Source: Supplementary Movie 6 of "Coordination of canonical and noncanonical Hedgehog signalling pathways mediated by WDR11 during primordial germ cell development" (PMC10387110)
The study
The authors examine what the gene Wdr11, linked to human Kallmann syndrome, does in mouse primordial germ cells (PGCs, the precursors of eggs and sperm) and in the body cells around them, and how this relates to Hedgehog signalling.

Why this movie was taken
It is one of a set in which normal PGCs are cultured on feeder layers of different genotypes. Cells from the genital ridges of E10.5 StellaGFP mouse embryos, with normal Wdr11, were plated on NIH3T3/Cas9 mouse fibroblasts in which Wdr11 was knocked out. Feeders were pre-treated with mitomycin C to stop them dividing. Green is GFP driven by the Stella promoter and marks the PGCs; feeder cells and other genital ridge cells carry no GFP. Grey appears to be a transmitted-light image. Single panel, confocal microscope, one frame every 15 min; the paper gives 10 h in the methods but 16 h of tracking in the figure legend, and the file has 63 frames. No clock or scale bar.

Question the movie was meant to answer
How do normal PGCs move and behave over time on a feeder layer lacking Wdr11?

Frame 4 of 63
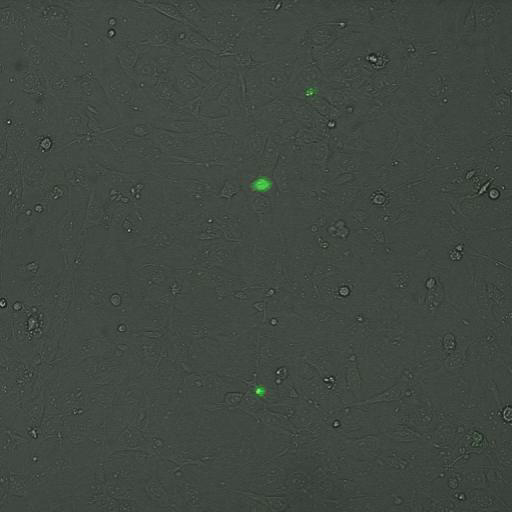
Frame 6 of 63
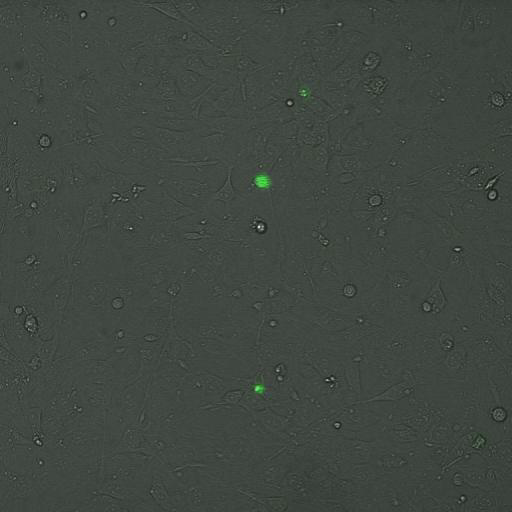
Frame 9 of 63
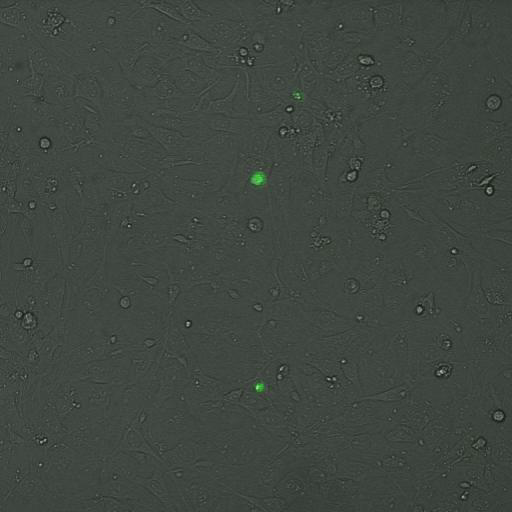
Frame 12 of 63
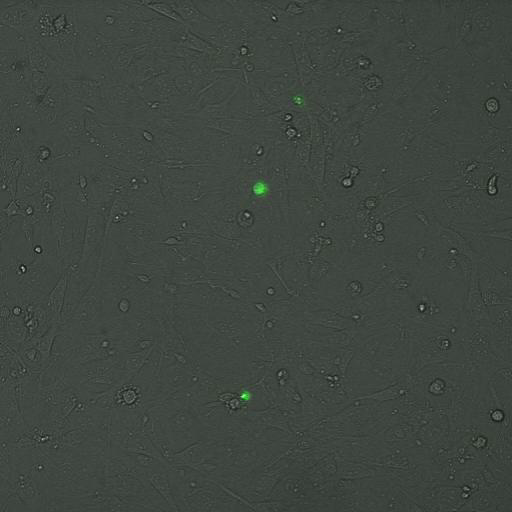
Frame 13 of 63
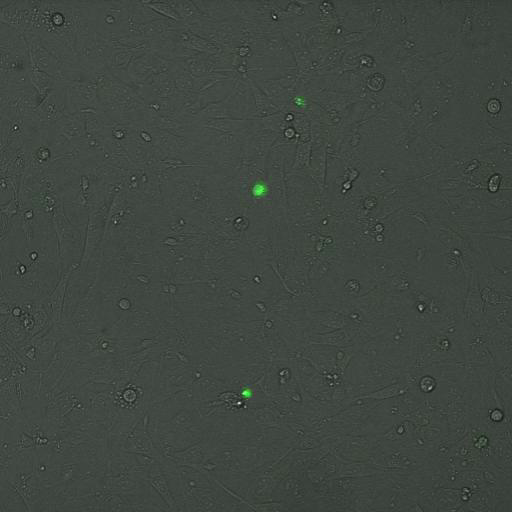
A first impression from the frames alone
A small unlabelled round body stays near the upper PGC for about six hours, then leaves fast on a nearly straight path that the PGC's own run later parallels. Seen: a dark-rimmed refractile body stays within a few PGC diameters of the upper PGC from about frame 6 to 28. At frame 29 it sits almost against the PGC. What looks like the same body is then far to the upper left in frames 31 and 32 and near the field edge by frame 34, where it nearly stops. It crosses close to half the field in about 75 min, far faster than any PGC. The upper PGC begins its own long run at about frames 32 to 36, in nearly the same direction but much more slowly. My notes missed this departure. Inference: a fast amoeboid cell (for example a macrophage or blood cell from the genital ridge) may have touched the PGC and left; the PGC may have been released by the departure, or may follow a shared feeder alignment or path. A loose body carried by a current is the main alternative, although its initial slow step, several consistent intervals and arrest are less typical of one. Identity across 15 to 30 min gaps is assumed.

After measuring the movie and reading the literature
Loose round cells mostly drift one way
A small unlabelled round body sits near a germ-cell precursor for about six hours and then crosses half the field in a straight line, but two other bodies followed for long in the same dish make similar stop-and-go dashes in the same direction with no germ-cell run beside them, so passive drift is likelier than a cell that touched and released the germ cell.

The tests that matter most could not be run: no marker says what the body is, and no tracer or faster imaging shows what moves it. Cause is therefore inferred.

The event itself is real. A small round unlabelled body enters from the right in frames 2-5, stays near the upper germ cell and a debris clump until frame 28, and lies almost against the germ cell in frame 29. It then travels about 250 pixels, half the field, in five intervals on a nearly straight line, stalls for about an hour, and leaves after frame 40. Frames 30 and 33 show the same body. The image does not shift. The germ cell, almost still until frame 32, then makes a slower run, fastest in frames 36-41, with a heading within three degrees.

The reader said other loose bodies making the same jump would refute an active departure. None jumps in exactly those intervals, but others do so at other times. Of 39 fast steps in this movie, 38 go left, an order that disappears when frames are mismatched. Steps of one body are not independent; merged, 10 of 11 track fragments go left, or 8 of 9 without this body. Two others have long tracks checked by eye. One crosses in frames 6-12. The second enters at frame 27, rests by debris until 34, moves, rests again for frames 39-49, then crosses to the left edge by frame 63. I first counted it as two. So three of three long-tracked bodies pause and run leftward, two of them without a germ-cell run beside them. In other movies, two of three testable ones show a common direction per body and one does not; two are untestable.

The best account is loosely held cells or remnants that snag and let go one at a time under a weak steady bias. Against it, starts are not synchronous and speeds vary, so crawling leukocytes stay possible; such cells traffic at E10.5. Feeder texture is weakly aligned with the paths and may contribute.

Release of the germ cell rests on one event, with a wait of three to four frames, and the germ cell runs to and past another debris cluster. Carriage of the germ cell by the same bias is weak too: over its run one other germ cell moved left and one right.

The paper's co-culture figure, Fig. 8, plots only distances of green cells, and the passages read mention no drift correction. The finding is best treated as ordinary movement of loose material.

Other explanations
(1) Active amoeboid leukocyte or macrophage, about 20%. For: unsynchronised starts, uneven speed, long rests. Against: round and refractile with no visible front or tail; 3 of 3 long-tracked bodies share one sense. A common gradient could do this and is untested. (2) Feeder alignment, as contributor to the paths, about 20%: texture axis 158 deg along the body's path and 150 deg by the PGC (coherence 0.26), 164 deg over the whole field but coherence only 0.06; an axis alone does not give one sense. (3) Departure released the PGC, under 5%: 1 event of 1, PGC still for 3-4 frames after the body left; the PGC then ran to and past another debris cluster. (4) PGC partly carried by the bias, about 15%: same heading, but in f33-42 the middle PGC moved (-11,+5) and the lower (+12,+3) px, so 1 of 2 other PGCs went the opposite way. (5) Stage drift, splice or mistaken identity, under 5%. Rivals 2 and 4 can coexist with the best explanation.

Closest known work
Nearest opened by passages: PMC5758709, yolk-sac pre-macrophages trafficking in blood, peaking near E10.5, some rolling. Same: fast round blood-lineage cells exist at this stage. Different: inside vessels under blood flow, no PGCs, no culture. PMC10017703 (passages): earliest fetal testis macrophages are yolk-sac derived; nothing returned on contact and release. PMC3188585 (passages): E7.5 PGC speeds (average 29 um/h). PMC12409985 (passages): review of mouse PGC migration; no leukocyte release in passages returned. PMC10387110 (source, passages): GFP cells only. PMC11355451 (not opened): stage drift. No title or abstract found in checks reports a PGC run following departure of another cell. Left as new: nothing biological that is supported.

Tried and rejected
Stage drift by phase correlation (rejected). Identity swap during the run (rejected, every frame seen). A simple nearest-neighbour jump test gave many false jumps from missed detections and was replaced by mutual links with a mismatched-frame null. My first count treated tracks C (f27-38) and D (f49-63) as two bodies; frames 38-49 show one continuous body, so the count of long-tracked others falls from three to two. My first count of other movies with a common direction (3, per link) falls to 2 per body. In MESM11 slow rings also drift right by 0.31 +/- 0.07 px per frame, so image drift there is not excluded. The one rightward fragment in the main movie (f17) was not confirmed by eye and is kept in the count. MESM14 and MESM8 are uninformative, not negative.

